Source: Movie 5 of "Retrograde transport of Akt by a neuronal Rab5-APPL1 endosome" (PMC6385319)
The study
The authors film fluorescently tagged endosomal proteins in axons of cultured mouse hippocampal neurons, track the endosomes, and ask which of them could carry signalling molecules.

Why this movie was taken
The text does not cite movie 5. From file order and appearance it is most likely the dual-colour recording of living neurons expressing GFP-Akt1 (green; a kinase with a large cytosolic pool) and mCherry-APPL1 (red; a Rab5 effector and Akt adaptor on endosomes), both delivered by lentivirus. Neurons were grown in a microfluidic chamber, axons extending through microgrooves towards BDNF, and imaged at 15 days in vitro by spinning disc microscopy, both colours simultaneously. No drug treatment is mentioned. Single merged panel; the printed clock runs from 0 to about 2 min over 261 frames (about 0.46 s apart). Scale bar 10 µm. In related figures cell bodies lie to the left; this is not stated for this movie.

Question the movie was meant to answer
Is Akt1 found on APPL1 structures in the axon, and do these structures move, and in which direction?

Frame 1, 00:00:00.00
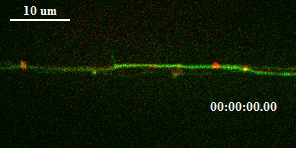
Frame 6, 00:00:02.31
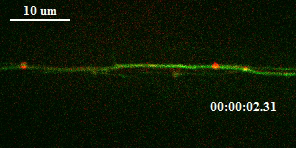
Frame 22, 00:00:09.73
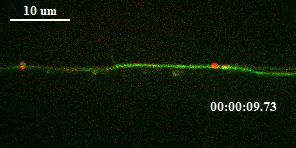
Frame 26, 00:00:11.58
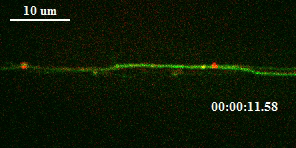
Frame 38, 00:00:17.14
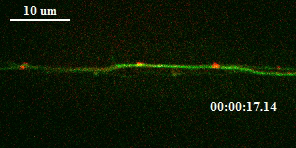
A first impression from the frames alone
Akt1 travels with two APPL1 endosomes through pauses and runs, in the same direction. Seen: two compact Akt1-plus-APPL1 spots stay together while paused and while running, about 0-25 s and again from 29 s for the first, and 50 s to about 1:34 for the second, without leaving an Akt1 spot behind. Known: Akt1 is largely cytosolic and APPL1 can bind Akt, so shared movement is stronger evidence than overlap in a thin axon. Inference: Akt1 is bound to, or inside, the moving organelle. An Akt1-poor endosome with strong APPL1 argues against channel crossover. This bears directly on the movie's question, but there are only two carriers, and polarity and kinase activity are unknown.

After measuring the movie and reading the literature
Akt1 rides on moving APPL1 endosomes in axons
In one recording of one field, two of three clearly moving APPL1 endosomes carried the signalling enzyme Akt1 with them towards the cell body, which is what the source paper already states and plots from this same recording.

The decisive controls cannot be run here: no free-GFP recording and no Akt-binding-deficient APPL1 on moving carriers. What can be tested is whether Akt1 moves with the organelle, which matters because most Akt1 is dissolved in the cytoplasm and a yellow spot in a thin axon proves little.

It does move, on two of three clear mobile APPL1 carriers in one field. Both run left over 36 and 43 µm. A search for the brightest green pixel, without continuity between frames, lands on the APPL1 spot in 75% and 87% of frames, against 9% by chance. The extra green is 39 and 26 grey levels, against nulls whose maxima were 8.6 and 6.5. It persists in pauses and runs with no offset. An earlier agreement of about 90% came from corridors drawn from the red track and is not relied on.

The third carrier has strong APPL1 and no detectable Akt1, although a green signal the size of carrier 2's would have stood at 8.9 SD. With the stationary blob, which is no greener than its surroundings, this excludes crosstalk. It is weaker evidence for selective loading, since that carrier enters along a dim separate neurite. The axon does not widen as carriers pass, which argues only weakly against a swelling filled with cytosol.

One measurement goes against a constant load. Past the bend the green/red ratio drops from 0.56 to 0.24 on carrier 1 and from 0.33 to 0.22 on carrier 2. Red falls too and the axon is dimmer there, so loss of Akt1 and optics cannot be separated. No compact Akt1 spot stays behind, but a thin brighter line at the bend after carrier 2 leaves room for a small deposit.

Co-movement is seen; association with the organelle is inferred at about 0.88 and recruitment by APPL1 itself at about 0.7. The paper's FRET, lost without the PTB domain and after dynasore, supports this, but in growth cones and not on these carriers. Kinase activity is untested.

This is the paper's own result. The title states it, and Fig. 4E plots this recording, with both carriers in the kymographs and left marked retrograde, which also settles the polarity the first reader called unknown. The nearest other opened papers show no Akt carriers moving in axons in the passages read. What is left is a per-carrier measure the authors say they could not obtain, from two positive carriers. Interest is low.

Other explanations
1. Cytosolic GFP-Akt1 in a local swelling around the vesicle: about 0.07. For: no free-GFP control; carrier 2's green keeps a similar share of local axonal green on both sides of the bend (0.35 and 0.28, overlapping). Against: the axon's transverse SD does not grow when a carrier is present (1.53 against 1.61 px, and 1.52 against 1.57 px), though the width is close to the optical blur, so this is a weak test; carrier 1's excess is 58% of local green right of the bend but 19% left of it. Carrier 3 is a weak control because it enters along a separate dim neurite.
2. Red-to-green crosstalk or video colour compression: about 0.02. Against: carrier 3; stationary APPL1 blob (red 187) is 4.6 levels less green than the flanking axon.
3. Chance overlap or noise: below 0.01 (time-shifted nulls).
4. Added event, Akt1 partly lost past the bend: about 0.15. For: the ratio falls on 2 of 2 carriers. Against: local axon dimmer, red falls too, channel-dependent focus not testable, no compact deposit.

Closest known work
Nearest: PMC6385319 (source; opened): same recording, same conclusion. Left over: per-carrier Akt1 excess, its null tests, and the lower green/red ratio past the bend.
PMC8373263 (opened): APPL1 moves retrogradely in dendrites towards the nucleus in hippocampal neurons; cites the source; no Akt co-movement in the passages read.
PMC5469940 (opened): APPL1/Rab5 endosomes support AKT activation in non-neuronal cells; no axonal co-transport.
PMC8497901 (opened): NGF-driven Akt phosphorylation in sensory axons; treats Akt on signalling endosomes as a hypothesis; no moving Akt carriers in the passages read.

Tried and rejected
First kymograph used a wrong axon trace; redone. First green sheet cropped through the axon. The earlier 89-90% track agreement used corridors set by hand from red and so favours agreement; the test without continuity (75% and 87%) replaces it. Compact Akt1 deposit at the bend: not found, small one not excluded. Local swelling: no widening, weak test. Movie 3 kymograph gave no usable tracks.

